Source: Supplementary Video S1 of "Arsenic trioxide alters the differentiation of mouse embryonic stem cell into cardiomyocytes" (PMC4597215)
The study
The authors make mouse embryonic stem cells (R1 line) differentiate into cardiomyocytes through embryoid bodies, for 15 days, with arsenic trioxide (0.1, 0.5 or 1.0 µM) or only its vehicle (NaOH, the control) present throughout, and examine gene expression, sarcomeric proteins and contractile properties.

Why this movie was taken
It belongs to the contraction assay. Embryoid bodies were plated on gelatin-coated glass-bottom dishes, cultured to day 15 and filmed live in a Nikon BioStation at 37 °C and 5% CO2. Movement in such videos was used to calculate beat frequency, contraction force, contractility and kinetic energy. There are four videos and four conditions; this first one is probably the vehicle control, but neither its caption nor the frames shown say so. Single greyscale transmitted-light-type view; no fluorescent marker is mentioned for these recordings. Frame interval, playback speed and scale are not given; many of the 630 frames are duplicates.

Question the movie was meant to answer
Does the cell mass show spontaneous contractile movement, and if so how often, how strongly and over how much of the field?

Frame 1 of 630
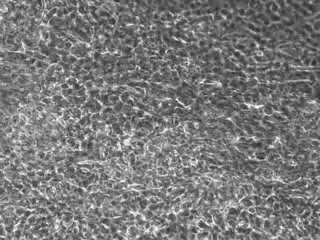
The embryoid body has spread into a dense, multilayered sheet in which cardiomyocytes, if present, share space with other descendants of the stem cells. In other mouse stem-cell cultures, pacemaker-like myocytes depolarise spontaneously, the action potential passes through gap junctions, and calcium entering through L-type channels triggers more release from the sarcoplasmic reticulum. Calcium binding to troponin then lets myosin pull on actin in the sarcomeres; pumping calcium back out allows relaxation. Because the cells adhere to each other and to the gelatin, even a small contracting group drags passive neighbours along, so a moving area can be larger than the muscle itself. The assay asks whether fifteen days of differentiation, with arsenic or vehicle, yielded tissue that contracts, and how often and how strongly.

Here the cells are packed without gaps: refractile borders outline small rounded or polygonal cells over much of the field, while longer, roughly parallel profiles run through the middle and toward one side. These could be elongated myocytes, fibroblast-like cells or matrix strands; without a marker, and with sarcomeres unresolved, shape cannot decide. The sheet looks intact, but one frame cannot tell rest from mid-contraction, so it serves only as the reference position for later displacement.

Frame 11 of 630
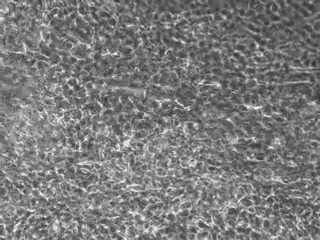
The tissue has probably begun to beat: after holding still through frame 9 it is drawn in on itself by frame 11. The branched refractile border near the left edge and the cells around it shift toward the middle of the sheet. The long parallel profiles on the opposite side shift the other way, also toward the middle, by a similar or slightly smaller distance, and the cells between are displaced across that line. Two sides closing on each other cannot be a drift of the whole dish, which would carry everything in one direction. If myocytes are responsible, their shortening draws much of the field inward, with anchored or passive neighbours dragged along. The shift is only a few thousandths of the field's width, so either the pull is weak or this is not its peak.

The smooth, featureless patches near the branched border are probably video compression failing to follow changing texture; I would not read them as gaps or torn cells. One small displacement without a seen return cannot distinguish a beat from slow creep. Recoil and repetition would identify rhythmic contraction.

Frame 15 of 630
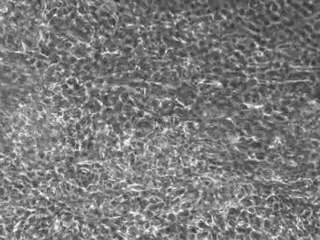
The tissue relaxes. The branched border near the left edge slips back outward, the long parallel profiles on the opposite side slip back the other way, and the cells of the centre return with them. Most of the recoil is over by frame 13, and by frame 15 the borders lie where they did before the shift. The whole moving field therefore recovers together, quickly at first and then more slowly.

If myocytes were pulling, this phase would reflect calcium returning to the sarcoplasmic reticulum and leaving through the sodium–calcium exchanger. Cross-bridges then detach, and stretched neighbours, matrix and titin spring the tissue back. None of this is visible here, and passive neighbours recoil in the same way.

Cell texture is returning where the smooth patches were, supporting a compression effect rather than gaps. A complete out-and-back movement within a few frames favours a beat over one-way creep, but one cycle gives no rhythm or frequency.

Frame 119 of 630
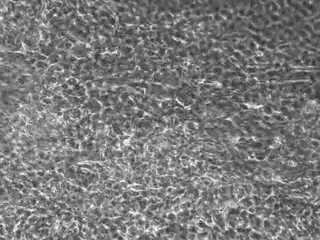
The embryoid body is beating: its cells contract, recoil and then hold still before the next excitation. Seven twitches follow one another in this interval, about 14 frames apart. In the latest one, cells near the left edge are pulled quickly toward the middle, borders around the centre shift and distort, and the long parallel profiles on the opposite side are drawn inward from the other direction, by nearly 1% of the field's width. Most of the displacement is reversed within about two frames, leaving a longer quiet phase. So the sheet is drawn together from both sides rather than tugged at one edge.

Creep or slow non-muscle contractility would not give such brief, reversible pulls. Coupled cardiomyocytes are the likely source, with a calcium transient driving each twitch. The pause probably reflects slow diastolic depolarisation in pacemaker-like cells, which the movie cannot show. Passive neighbours could account for part of the moving area.

Landmark borders rest almost where they did about a hundred frames earlier, so the tissue relaxes fully between beats, with no visible lasting shortening or detachment. Unknown timing prevents conversion to a beat rate.

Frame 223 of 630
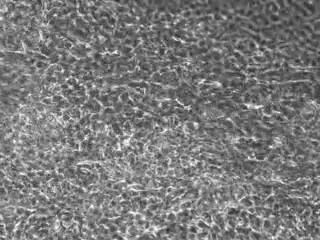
The tissue keeps the same working state: a brief twitch, then a long rest. Eight twitches follow at intervals of 12 to 14 frames, slightly shorter on average than before. In the latest cycle the cells start at rest, are sharply displaced within about two frames, and are almost back two frames later. Both sides close on the middle: the long parallel profiles opposite the branched border travel inward by about 1.5% of the field's width, so that side takes a full part in the movement. The twitches near frames 149 and 163 look small, yet they arrive on schedule and move both sides. Most likely the brief peak fell between the recorded images; a weaker contraction is also possible.

Borders rest almost where they did about a hundred frames ago, with no visible contracture or detachment. If cardiomyocytes drive this, they are probably clearing calcium well enough between beats for cross-bridges to release, and a fairly regular pacemaker probably sets the interval.

In other cells, sustained arsenic trioxide suppresses the hERG potassium current (PMC9798418), which would be expected to delay repolarisation. Full mechanical recovery here neither shows nor excludes that, because voltage is not recorded and the treatment is not identified.

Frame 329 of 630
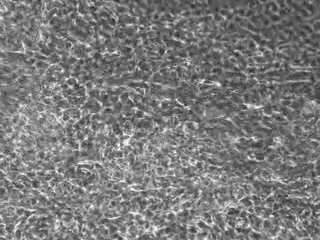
The embryoid body keeps beating in the same way, with no visible fatigue: eight more twitches come 12 to 16 frames apart. In the latest cycle the cells rest, are sharply displaced, return almost to their starting positions by the next sampled moment, and then hold still for the remaining eight or so frames. Cell borders again settle almost where they lay about a hundred frames ago. A spacing that varies only modestly makes a fairly steady pacemaker likely.

The field moves as one event, but not as a single simultaneous pull. When a twitch is caught early, as near frame 291, the centre is carried toward the side with the long parallel profiles; when one is caught later, as near frames 251 and 265, the centre has begun to swing the other way. The point on which the cells converge therefore shifts during the twitch. Shortening probably reaches some parts of the tissue slightly before others, as conduction through gap junctions would cause, although uneven stiffness or unequal relaxation could give the same swing. The parallel profiles are drawn inward with every strong beat, so they may be muscle or passive tissue under pull, but they are not immobile.

The return looks quicker than in the earlier cycle, but with duplicated frames and few sampled phases this does not show faster calcium removal. Blurred cell texture at the peak is probably compression, not cell damage.

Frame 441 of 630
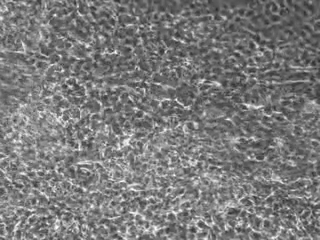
The embryoid body keeps beating with no visible sign of fatigue, through eight more twitches 12 to 16 frames apart. In the latest cycle its cells rest, are briefly distorted, lie almost back in place by frame 433, and stay quiet for about eight more frames. Brief twitches with long rests look typical, though frame spacing cannot give a relaxation time.

The swing within a twitch recurs. Around frames 361 and 417, at the very start of a pull, the centre slides away from the branched border while the opposite side has hardly moved. By frames 363, 391 and 405 the opposite side is drawn inward and the centre is displaced back the other way. This order repeats from beat to beat, which fits activation that follows the same route each time, although fixed differences in tissue stiffness would also repeat.

The blur that comes with a twitch probably does not show the cells thickening out of focus. It is strong at frame 417, when the centre has barely moved, and nearly absent there at frame 347, when the cells are fully displaced; compression lagging behind sudden motion explains that better.

Borders rest almost where they did over a hundred frames ago. Because ATP is needed both to detach myosin and to pump calcium away, such complete recovery suggests that the presumed myocytes' energy supply still meets demand. It does not reveal the treatment.

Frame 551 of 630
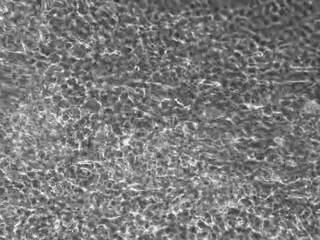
The embryoid body is still beating one twitch at a time, with full rest between twitches and a mean spacing again of 14 frames. In this cycle, cells are pulled out of place within about two frames and remain displaced at the next sampled moment, which is almost a repeat of the same image. They are back about three frames later and then stay quiet. The apparently faster return in the previous two cycles was therefore probably a matter of sampling and duplicated frames, not quicker relaxation.

The twitches near frames 527 and 543 look small, but they come on time and the centre still moves out and back, so the beat is not lost there. Their peaks probably fell between the recorded images. In the full-sized twitches, such as the one near frame 513, both sides close on the middle, the side with the long parallel profiles included.

The twitches stay separate and do not fuse. In cardiac muscle generally, a long action potential keeps the membrane refractory through most of the contraction, so force cannot sum; the rest also lets calcium channels recover and the sarcoplasmic reticulum refill. The same mechanisms probably operate here, although neither voltage nor calcium is recorded.

Resting cell borders match those at frame 441, so the tissue shows no visible lasting shortening or detachment.

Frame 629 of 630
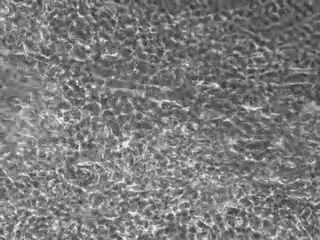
The embryoid body ends the recording still beating, caught in the recoil of one more twitch. Its cells rest quietly for about nine frames, then are abruptly pulled inward from both sides. Two frames later the branched border near the left edge has slipped much of the way back outward, the ring of small cells beside it is nearing its resting place, and the long parallel profiles opposite have recovered more than half of their inward shift. The centre lags, with most of its displacement still to undo. If myocytes drive this, calcium is already falling and cross-bridges are releasing.

Two earlier twitches here, near frames 555 and 599, show the same order as before: the centre is first carried toward the parallel profiles and then swings back as the pull ends. The tissue seems to follow one sequence on every beat.

So the tissue contracts spontaneously across most of the field, at intervals of 14 to 16 frames here and with no visible decline. That fits a fairly regular pacemaker and coupled cardiomyocytes, probably dragging passive neighbours. Beats per minute and force need the missing time and length scales, and any effect of arsenic needs the other conditions.

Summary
The embryoid body behaves as a coupled, spontaneously beating tissue. Probably, pacemaker-like cardiomyocytes fire, gap junctions spread the excitation, calcium switches on the sarcomeres, and calcium removal lets the sheet spring back. The movie shows only the mechanics. The first beat is the small inward shift at frame 11, fully undone by frame 15. From then on the cells twitch for a few frames, return, and rest about nine frames, until frame 629, where the last twitch is recoiling. In all there are 46 twitches, with a mean spacing of 13.7 frames and no beat missing. The spacing wanders a little, from about 12.8 frames in the stretch around frames 163 to 291 to about 14.3 near the end. Each strong twitch draws both sides toward the middle: the side with long parallel profiles moves inward by about 1 to 1.5% of the field's width, and the side with the branched border by a similar or larger amount. The upper corner beyond the profiles and the lower margin move least. Resting borders creep by less than 0.3% of the field's width over the recording, so I see no visible lasting contracture or detachment and no weakening trend.

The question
Yes, the mass contracts spontaneously and repeatedly. Complete out-and-back cycles occur throughout, including those around frames 109, 213, 319, 433 and 543. Movement covers almost the whole field, though how much of it is muscle is unknown. How often is answered only in frames, about 13.7 per beat, because the frame interval, playback speed and duplicates prevent conversion to beats per minute. How strongly is answered only as displacement relative to the field; scale, tissue stiffness and out-of-plane motion are missing. Compared in the same way, this recording shows larger displacement than two of the study's other videos, which twitch about half as far and with more gaps, while the fourth barely moves. One field per video, with no treatment named in the frames, cannot turn that into an effect of arsenic. Overall the movie answers the question partly.

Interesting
First, the twitch has an internal order. At its start the centre slides toward the parallel-profile side; later it swings back, and the point of convergence ends nearer the branched-border side. This repeated in each of the dozen or so beats caught early enough to see it. It may reflect conduction along a fixed route, or uneven stiffness and relaxation. I am confident of the order, not of its cause. High-speed calcium mapping, with and without a gap-junction blocker or blebbistatin, would test it.

Second, the side with long parallel profiles is pulled as clearly as the rest of the sheet. It could be dragged through matrix and fibroblast-like cells, or hold contracting myocytes. Calcium imaging with local strain maps, then troponin and vimentin staining, would separate these.

Third, some twitches look small, for example near frames 149, 163, 527 and 543, where the kymograph marks are faint. Beats did occur then, on schedule, so the pacemaker did not pause and no beat failed. Most were probably caught between images, since a twitch can be over within two frames, but true beat-to-beat variation in strength cannot be excluded. Original timestamped footage would decide.

